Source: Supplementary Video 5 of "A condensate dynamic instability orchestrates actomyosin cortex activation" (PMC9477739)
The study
The authors film the cortex, the actin-rich layer beneath the cell membrane, of Caenorhabditis elegans oocytes during maturation, when the oocyte forms its first active, contractile cortex. They follow F-actin together with proteins that promote branched actin nucleation, and use RNAi to test what these proteins do.

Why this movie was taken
It is the strong-depletion case for ARX-2, the C. elegans ARP2 subunit of the ARP2/3 complex, which nucleates branched actin. The oocyte had 24 h of RNAi feeding against arx-2. Magenta is LifeAct::mKate, which labels F-actin; green is WSP-1::GFP, the worm N-WASP, which activates ARP2/3. Overlap looks white. Single panel. The paper's comparable oocyte images are TIRF views of the cortex of oocytes isolated from the mother; the caption does not restate this for the movie. The clock (min:s) runs from 00:00 to 02:49 over 170 frames, so about 1 s per frame. Scale bar 10 µm (white, bottom right edge).

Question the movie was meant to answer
When ARX-2 is strongly depleted, how are F-actin and WSP-1 arranged at the oocyte cortex, and how, if at all, does this change over time?

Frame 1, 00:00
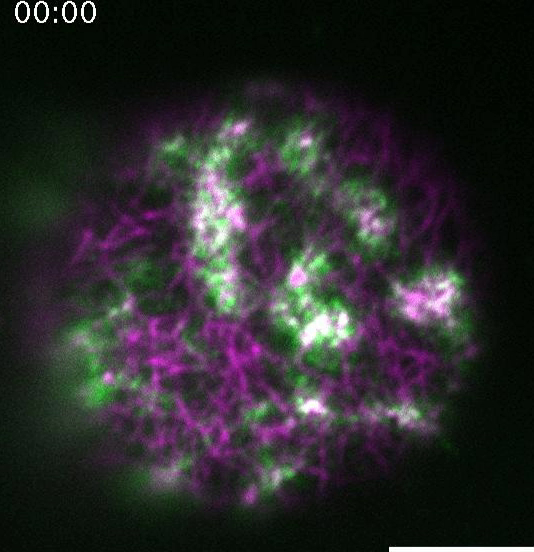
The C. elegans oocyte is building its first contractile cortex, an actin layer under the membrane whose filaments will carry myosin-driven tension. Normally WSP-1 is activated at the membrane and switches on ARP2/3, which grows branches from existing filaments. Each new filament offers sites for further branching, so assembly feeds itself until actin build-up, WSP-1 loss and disassembly end it. In unperturbed maturing oocytes this is known to produce small WSP-1/F-actin foci that live only seconds. Depleting ARX-2 weakens the branching step while leaving the activator in place, and so tests whether branching limits how much WSP-1 gathers and for how long.

In this oocyte WSP-1 still reaches the cortex, but it is gathered into irregular patches several micrometres across, one of them a band roughly 10 µm long, rather than scattered small foci. The patches are granular inside: F-actin coincides with WSP-1 in some cores, while WSP-1-rich, actin-poor areas lie beside them. Between patches, F-actin forms a mesh of long filaments or bundles with little WSP-1, probably built by unbranched nucleators such as formins. The actin within patches could come from residual ARP2/3 or from captured filaments. One frame cannot show whether the patches persist or turn over.

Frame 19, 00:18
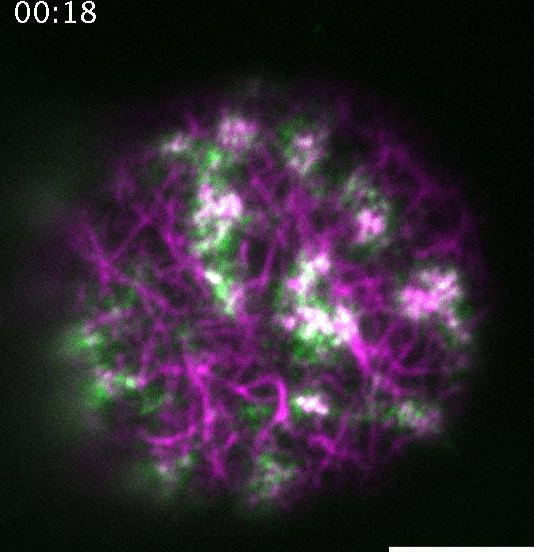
The WSP-1 patches are turning over far more slowly than normal foci: nearly all hold their places for 18 s, which answers the question left open at the start. In an oocyte with normal ARX-2 from the same study, foci last a median of about 12 s and the WSP-1 pattern is largely new after 20 s; here it has hardly changed. Probably, with little ARP2/3, branched actin builds too weakly to drive WSP-1 off the membrane, so the activator lingers. The patches are not inert, though. They draw in, losing about a fifth of their WSP-1-covered area without their brightest parts dimming. The long band narrows toward its lower end and breaks into clumps, the thin WSP-1 strand between two lower patches weakens, and F-actin comes to fill more of several cores, so slow assembly or filament capture may continue there.

The actin between patches behaves very differently. Its filaments rearrange within about 3 s, and by the end the mesh has coarsened into longer, thicker bundles, including one abutting the central patch and a sharply curved one beside a small patch. Formin-driven elongation with crosslinking could produce these, and myosin pulling or buckling could bend them, but neither protein is labelled.

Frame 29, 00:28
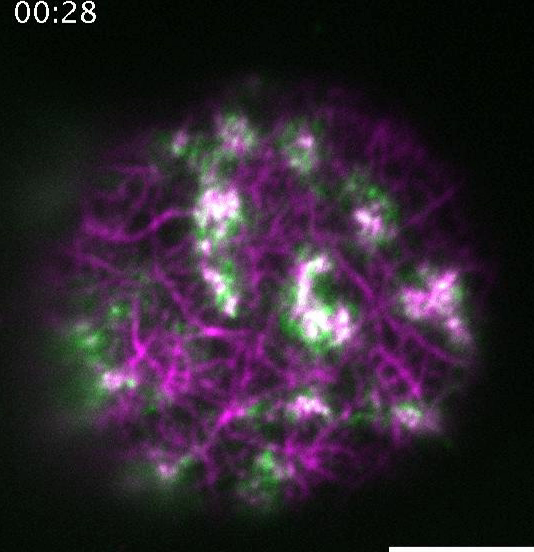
The cortex is still running on two clocks. The WSP-1 patches keep their places for another 10 s, while the actin bundles between them come and go within seconds. The sharply curved bundle draws down to a bright node by 00:21 and is gone by 00:25, and the bundle abutting the central patch disperses over the same few seconds. New ones appear elsewhere, including one reaching the upper clump of the long band. The coarsening noted at 00:18 was therefore a passing state, not a steady trend. Shrinkage to a node would suit myosin-driven contraction followed by disassembly, though filaments leaving the thin imaged layer could look similar.

Within the patches, actin and WSP-1 reorganise slowly. The central patch resolves into a hooked core rich in both, with actin-poor WSP-1 along its lower edge and in its hollow, while WSP-1 at the top of the long band dims. Probably residual branching builds actin locally, yet too little to clear WSP-1 from the whole patch.

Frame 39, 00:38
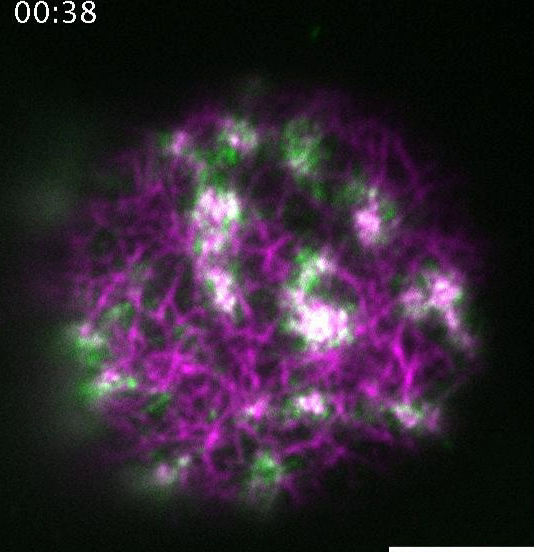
The WSP-1 patches persist through another 10 s, but actin now comes and goes within them while WSP-1 stays. In the small patch near the top, right of the long band, the actin core fades and leaves mostly WSP-1. The central patch's hooked arm also loses actin, while its lower part fills into a compact core rich in both, taking over much of the actin-poor lower edge. Actin turnover therefore seems only loosely tied to WSP-1 loss, which fits weak, patchy residual branching, though filament capture and release could do the same.

A small WSP-1 spot beside a lower patch shows the same independence. F-actin there roughly doubles from about 00:33, forming an actin-rich node, yet the spot's WSP-1 does not fall. Actin build-up is thus not displacing the activator on this timescale, whether the actin is branched locally or is simply a bundle arriving.

Between patches, the long bundles, including the one reaching the long band, disperse within about 5 s into a finer, shorter-meshed network, so unbranched actin keeps turning over without the patches following.

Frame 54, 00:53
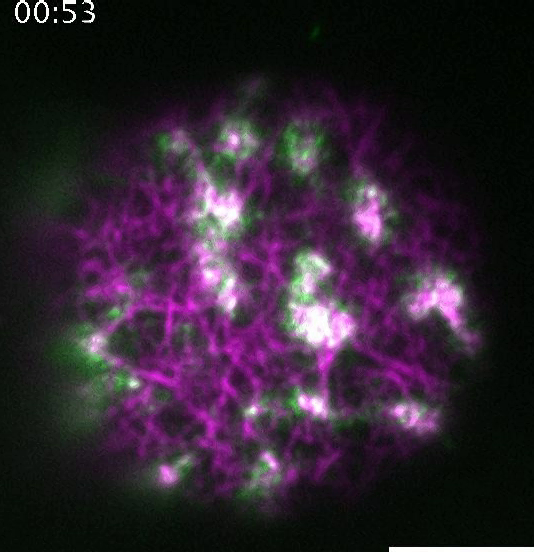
The WSP-1 patches stay in place for another 15 s, while actin keeps redistributing inside them. The middle of the long band loses actin by about 00:43 and remains WSP-1-rich for several seconds before its lower clump regains some. The bottom patch, formerly mostly WSP-1, gains an actin core. In several patches the two now sit side by side: the small patch below the central one keeps WSP-1 on one flank and actin on the other. Residual branching could be laid out this unevenly, though captured actin would look similar.

The spot beside that small patch adds to the evidence that actin does not clear the activator here: its F-actin stays high after the rise seen at 00:38, while its WSP-1 climbs by about a third by 00:52. The two build up together, as if WSP-1 were promoting or catching actin without being removed by it.

Between patches, one long bundle forms by 00:43 and disperses after about 00:48. Another abuts the central core, and by 00:53 a strand runs from there to the small patch below. Patches may therefore anchor the unbranched mesh, yet neither visibly moves, so any tension is probably weak or resisted.

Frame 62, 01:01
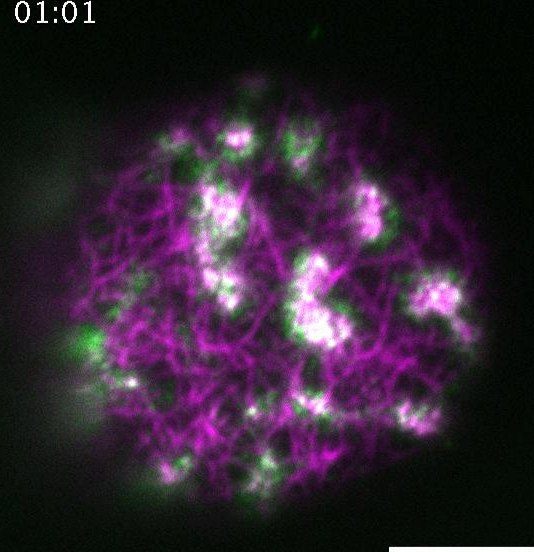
The WSP-1 patches have now lasted a full minute in place, and actin is refilling areas it had left, so loss of actin does not end a patch. Over a few seconds the hooked arm of the central patch, actin-poor at 00:53, regains F-actin until it matches the lower core, with WSP-1 fringing its outer edge. The small round patch above the long band also builds a stronger core, and the upper-right patch gains actin upward, leaving WSP-1 on its lower flank. The reverse happens at the oocyte's left margin, where a patch loses its actin by about 00:58 and its WSP-1 then stands out. Lingering activator probably allows weak, repeated rounds of residual branching, though filament capture remains possible.

The single strand linking the central core to the small patch below gives way by about 00:57 to two fainter strands enclosing an actin-poor gap, while new bundles appear elsewhere, including one abutting the regrown arm. Any anchoring of the unbranched mesh by patches is therefore continually remade, and the patches hold position throughout.

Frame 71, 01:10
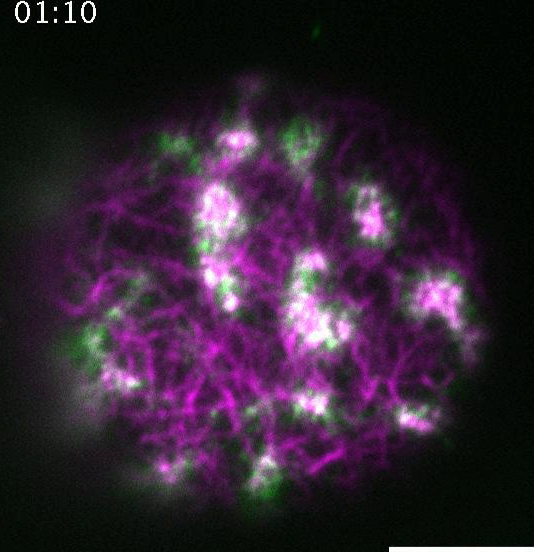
The regained actin was a passing round: the central patch's hooked arm loses F-actin again by 01:10, exposing WSP-1 between its tip and lower core, about ten seconds after it filled. The long band breaks up similarly. From about 01:04 its lower clump separates into two actin-rich nodes around a WSP-1-rich centre, while its top fills into a more even core. The small patch at the upper left also loses actin and keeps WSP-1. Neighbouring parts of one patch thus cycle out of step, as expected if weak residual branching flares locally, though captured filaments could do this too.

The left-margin patch does the opposite: actin returns across it while its WSP-1 holds nearly steady, so the activator stands out less without leaving. As in the central patch, actin comes and goes on WSP-1 that stays.

Between patches, a curved bundle under the long band disappears by about 01:06, and the one abutting the arm fades by 01:10. New straight bundles form lower down, so unbranched actin keeps turning over while the patches stay put.

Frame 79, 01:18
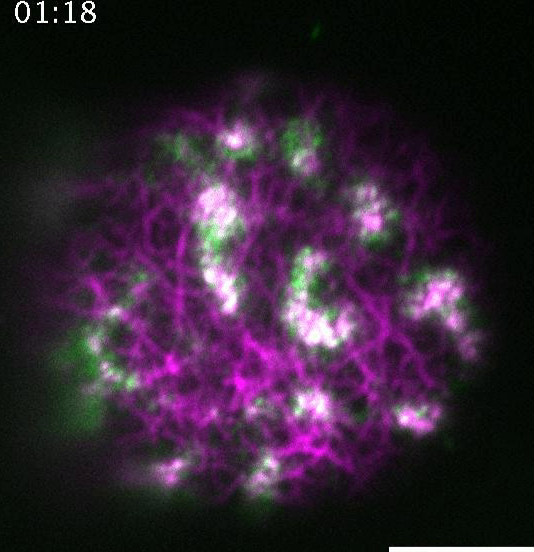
The unbranched mesh is now concentrating into WSP-1-poor nodes. From about 01:15, F-actin between the patches brightens into star-like foci with radiating bundles: one group below the long band, one beneath the small patch under the central one, and a branching junction beside the central core. The filaments around the group beneath the small patch show no measurable inward movement as it brightens, so local assembly and crosslinking of formin-built filaments are likelier than pulling by myosin, though none of those proteins is labelled. Because the nodes recruit no visible WSP-1, dense actin alone does not seem enough to found a patch.

The patches stay put, and their parts still cycle out of step. The two actin nodes in the long band's lower clump rejoin by about 01:14, while the band's middle loses actin and is left WSP-1-rich. The central hook's arm also keeps losing actin as its lower core stays filled. The WSP-1-rich top patch gains actin at its lower end, whereas the round patch beside it shrinks to a smaller core above exposed WSP-1. This still fits local, weak residual branching, or filament capture.

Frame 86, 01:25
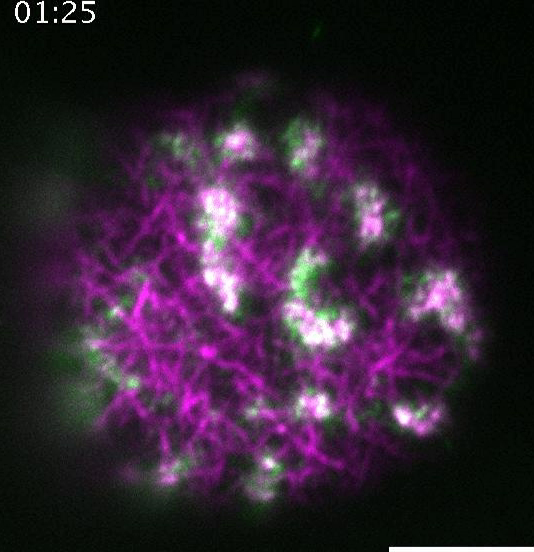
The unbranched actin does not hold its star-like foci: those below the long band and beneath the small patch under the central one disperse by about 01:22, and the junction beside the central core loosens. Straighter bundles replace them toward the left side, and a compact node with radiating filaments forms below the long band by about 01:23. The gathering seen at 01:18 was therefore another brief state. Crosslinking or myosin focusing could rebuild such nodes, but the new one again draws in no visible WSP-1, supporting the view that dense actin alone does not found a patch.

The patches stay in place while their actin shifts. The central hook's arm is left WSP-1-rich, most clearly around 01:22, as its lower core stays full of actin. The long band's middle instead regains actin from about 01:24, and the top patch's actin extends upward. Weak residual branching on persistent WSP-1 still fits this local refilling, as does filament capture.

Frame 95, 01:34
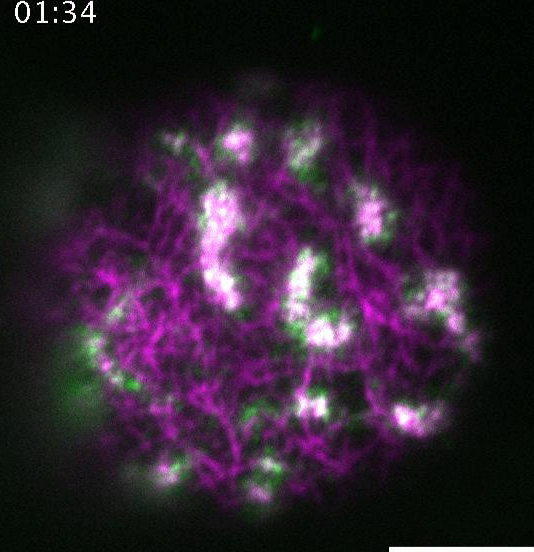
The central patch is starting another round of actin assembly on WSP-1 that never left. Its hooked arm, WSP-1-rich and actin-poor until about 01:26, refills with F-actin from 01:28 and is largely full by 01:31, with WSP-1 fringing the hollow. The same arm had filled by about 00:20 and again around 01:01, with low points near 00:44 and 01:23, so actin has returned to one site repeatedly, roughly every 40 s so far. WSP-1 along the arm's outer side rises by about a sixth as the actin fills in, so this round adds activator rather than removing it. Meanwhile the corner joining the arm to the lower core loses actin and exposes WSP-1. This repeated, out-of-step refilling favours residual branching that restarts on lingering activator, though filament capture is not excluded. The long band's middle also fills, by 01:28, leaving WSP-1 visible mainly at its edges.

Between patches, the node below the long band fades after 01:26, and a lower focus disperses by 01:34. A strand again links the central core to the small patch beneath, as at 00:53, so these patches may repeatedly catch unbranched bundles without being moved.

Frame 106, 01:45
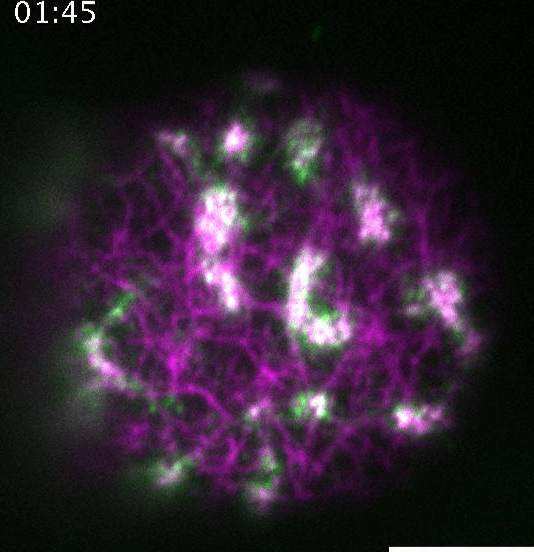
The central patch is completing the round of actin assembly that began in its arm. The corner joining arm to lower core, still WSP-1-rich and actin-poor until about 01:40, fills with F-actin by 01:43, so the hook becomes continuous while WSP-1 persists in its hollow. This stepwise filling suggests residual branching spreading locally over lingering activator, although filament capture could also do it. The long band again goes the other way, losing actin at its middle by 01:45.

The small WSP-1 site left of the patch beneath the centre tests whether actin clears the activator at small sites too. Its F-actin is lowest around 01:34–01:37, which makes WSP-1 look prominent, then more than doubles into a node by 01:43–01:46. WSP-1 in the spot stays nearly constant throughout, so nothing is cleared. The left-margin patch also gains some actin on steady WSP-1.

Between patches, a straight bundle lasts from about 01:38 to 01:43, then loosens. A new strand bridges the long band and central hook by 01:43, yet neither moves.

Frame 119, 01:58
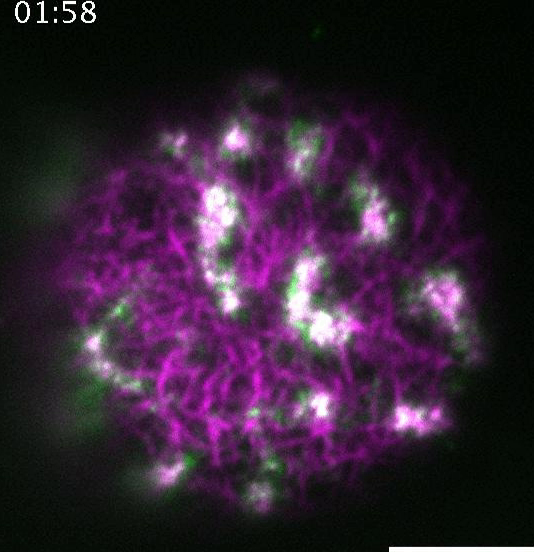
Actin is redistributing over the central patch while its activator stays. F-actin spreads into the hook's inner corner and brightens the lower core, covering WSP-1 that had stood out in the hollow; WSP-1 itself does not leave there but rises slightly. Along the arm's outer edge and at the corner, actin has thinned by 01:58, so WSP-1 stands out there instead. Assembly on one side and loss on the other fit local, out-of-step residual branching that does not clear WSP-1 even over a micrometre, though filament capture could look the same. The long band's lower part again breaks into actin nodes around WSP-1-rich gaps from about 01:54.

The small site left of the patch beneath the centre agrees: its actin node weakens by 01:52 while its WSP-1 persists and then slowly strengthens.

Between patches, the open mesh and the strand joining band to hook give way to a denser, finer network by 01:52–01:54, which coarsens by 01:58 into short bundles, many roughly parallel. Formin-driven filling-in followed by crosslinking probably explains this, with the patches still fixed in place.

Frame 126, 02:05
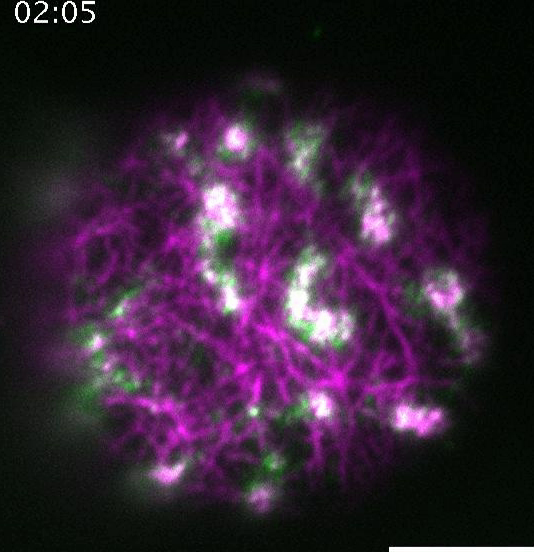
The unbranched actin is focusing again, this time into long bundles that converge between the patches. The short, roughly parallel bundles below the centre last until about 02:00. From 02:02 filaments fan out beneath the central hook, a long curved bundle appears to its right by 02:03, and by 02:05 bundles meet in a node just above the small patch beneath. Formin-driven elongation with crosslinking or myosin focusing would explain this. The node again draws in no visible WSP-1, and the neighbouring patches do not move.

WSP-1 persists where actin thins. The long band's middle loses F-actin from about 02:02 and is left with a distinct WSP-1-rich spot by 02:04, and the left-margin patch breaks into small actin grains among WSP-1. In the central patch, the compact lower core becomes more granular, with WSP-1 along its lower edge and corner. The small site left of the patch beneath the centre instead tightens into a spot containing both, at the end of a bright bundle, so filament capture is as plausible there as residual branching.

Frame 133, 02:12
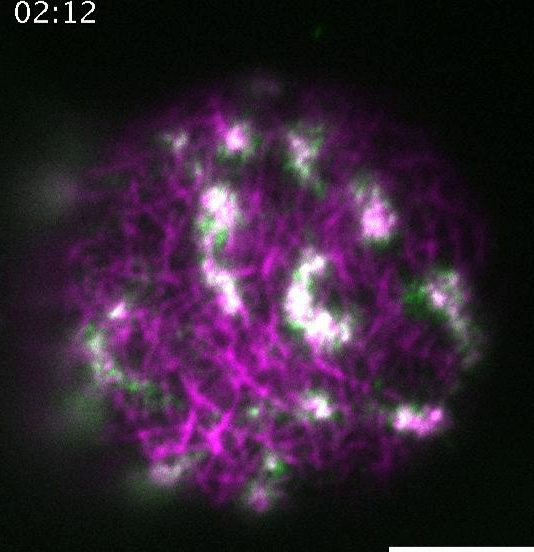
The central patch is entering another round of actin assembly on WSP-1 that stayed in place. Its corner, WSP-1-rich through 02:08, fills with F-actin by 02:10, making the hook continuous. The same corner filled by 01:43, thinned by about 01:51, partly refilled near 02:00 and thinned again by 02:07. Actin therefore returns at irregular intervals rather than on a fixed cycle, as might be expected if weak residual branching restarts locally by chance, or if filaments are captured now and then. The long band's lower half also fills. At the right margin, the actin core thins and so does the actin beside it, which exposes a WSP-1 lobe already present there; its WSP-1 changes little, so the activator again stays without much actin.

The small site left of the patch beneath the centre points to filament capture: its bundle detaches by 02:08, leaving a WSP-1-rich spot that then dims.

Between patches, the converging bundles and their node disperse by 02:10, while a new star-like node gathers at the lower left from 02:08. Crosslinking or myosin focusing probably rebuilds it, again without visible WSP-1.

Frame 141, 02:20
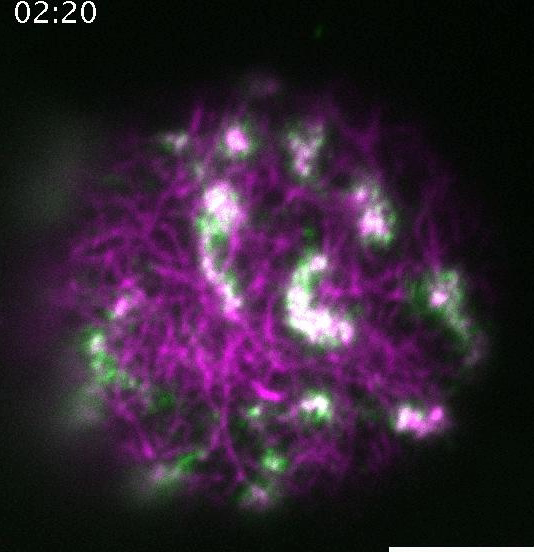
F-actin is thinning over several WSP-1 sites, and the activator stays behind. A small spot just beyond the tip of the central hook's arm is the one place where WSP-1 itself clearly rises: already faint, it strengthens at about 02:15 and is brightest by 02:19, as actin around it falls. WSP-1 recruitment can therefore increase without dense actin, although the membrane coming closer to the imaged layer could also brighten it. Elsewhere the change is in actin alone. An actin-poor area inside the left-margin patch and a streak at the oocyte's lower-left edge stand out because F-actin leaves them, the streak as the star-like node beside it disperses, while their WSP-1 holds nearly steady.

The established patches hold their places. The central hook stays filled, with WSP-1 at its rims, while the long band's lower half loses actin and narrows.

Between patches, a straight bundle reaching the small patch beneath the centre shortens from about 3.5 to 2 µm between 02:16 and 02:20, thickening as it pulls clear. Myosin-driven sliding or disassembly from its ends could explain this. The patch does not follow, so its attachment was weak or brief.

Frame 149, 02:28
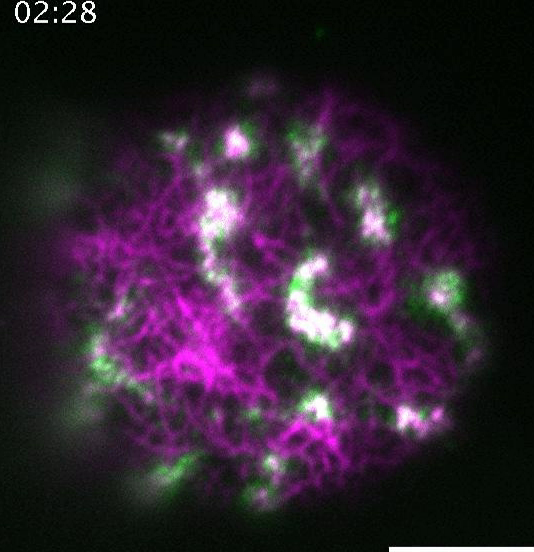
The unbranched actin is undergoing its largest gathering so far. From 02:23 F-actin concentrates below and left of the long band, and by 02:25 it forms a dense focus several micrometres across with radiating bundles, its centre about twice as bright as the mesh before. By 02:27 the mesh between this focus and the central hook has opened into actin-poor gaps, and by 02:28 the focus itself is loosening into loops. The surrounding filaments show no net inward movement while it brightens; a pull of even 0.03 µm/s should have been detectable. Local assembly beside disassembly therefore explains focus and gaps better than myosin drawing the mesh in, though very local pulling is not excluded. A second gathering builds against the small patch beneath the centre. Neither focus gains visible WSP-1 and no patch is dragged, as expected if little force is transmitted or if the patches are anchored independently.

In the central hook, the middle of the arm loses F-actin by 02:27 and exposes WSP-1, while the long band's actin-poor upper part refills. The WSP-1 spot beyond the arm's tip falls back to a faint level by 02:28, and the small site left of the patch beneath the centre weakens. Small sites thus vary more than large patches do.

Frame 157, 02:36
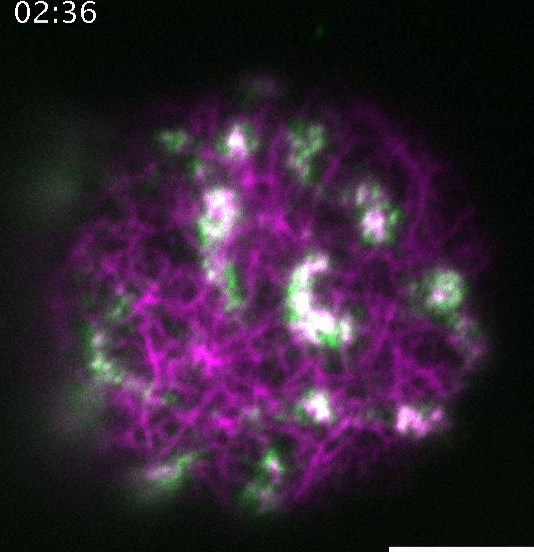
The unbranched actin is finishing its large gathering, thinning from the edges and then coming apart. The broad focus below and left of the long band is reduced to a smaller, star-like node with straight radiating bundles by 02:31–02:32, then thins into an open mesh by 02:36, as filaments refill the actin-poor gaps beside it. The node narrows while it dims, and the filaments around it do not move measurably inward, so loss from the periphery is likelier than contraction, though myosin is unlabelled. The gathering against the small patch beneath the centre also disperses by about 02:32, with straight bundles left below it. Neither patch is displaced.

The long band again loses actin but not activator. From about 02:32 F-actin leaves its lower tail, and by 02:35 a WSP-1-rich strip about 3 µm long stands out there. A bundle running up to this tail around 02:32 is gone as well, so some of the tail's actin may have been captured filaments rather than residual branching. The central hook remains filled, with WSP-1 along its arm's outer edge and again at its lower rim.

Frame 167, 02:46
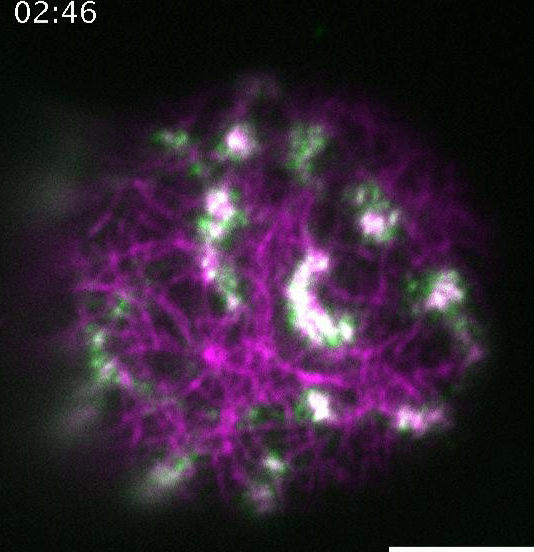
The unbranched actin is gathering again, with the focus now midway between the long band and the central hook. F-actin thickens below the band's tail by 02:41 and forms a star with bundles radiating toward both patches by 02:43. By 02:46 it has loosened into a compact node, a straight bundle beneath the hook and wide actin-poor gaps. As in the larger gathering, filaments show no measurable inward movement, so local assembly with disassembly around it is the simpler reading, and myosin pulling remains a guess. Neither flanking patch is drawn in.

On the patches, actin returns to persistent WSP-1. F-actin comes back at the tip of the band's exposed tail strip, and the hook's arm fills strongly while WSP-1 along its outer edge stays almost unchanged, so this round again clears little or no activator. The right-margin patch rebuilds its actin core as its WSP-1 also strengthens, while the band's upper core breaks up around WSP-1. Left of the small patch beneath the centre, the faint small site brightens from 02:43, its WSP-1 rising by about a third by 02:46 while its actin falls, so that unstable site is recruiting activator again.

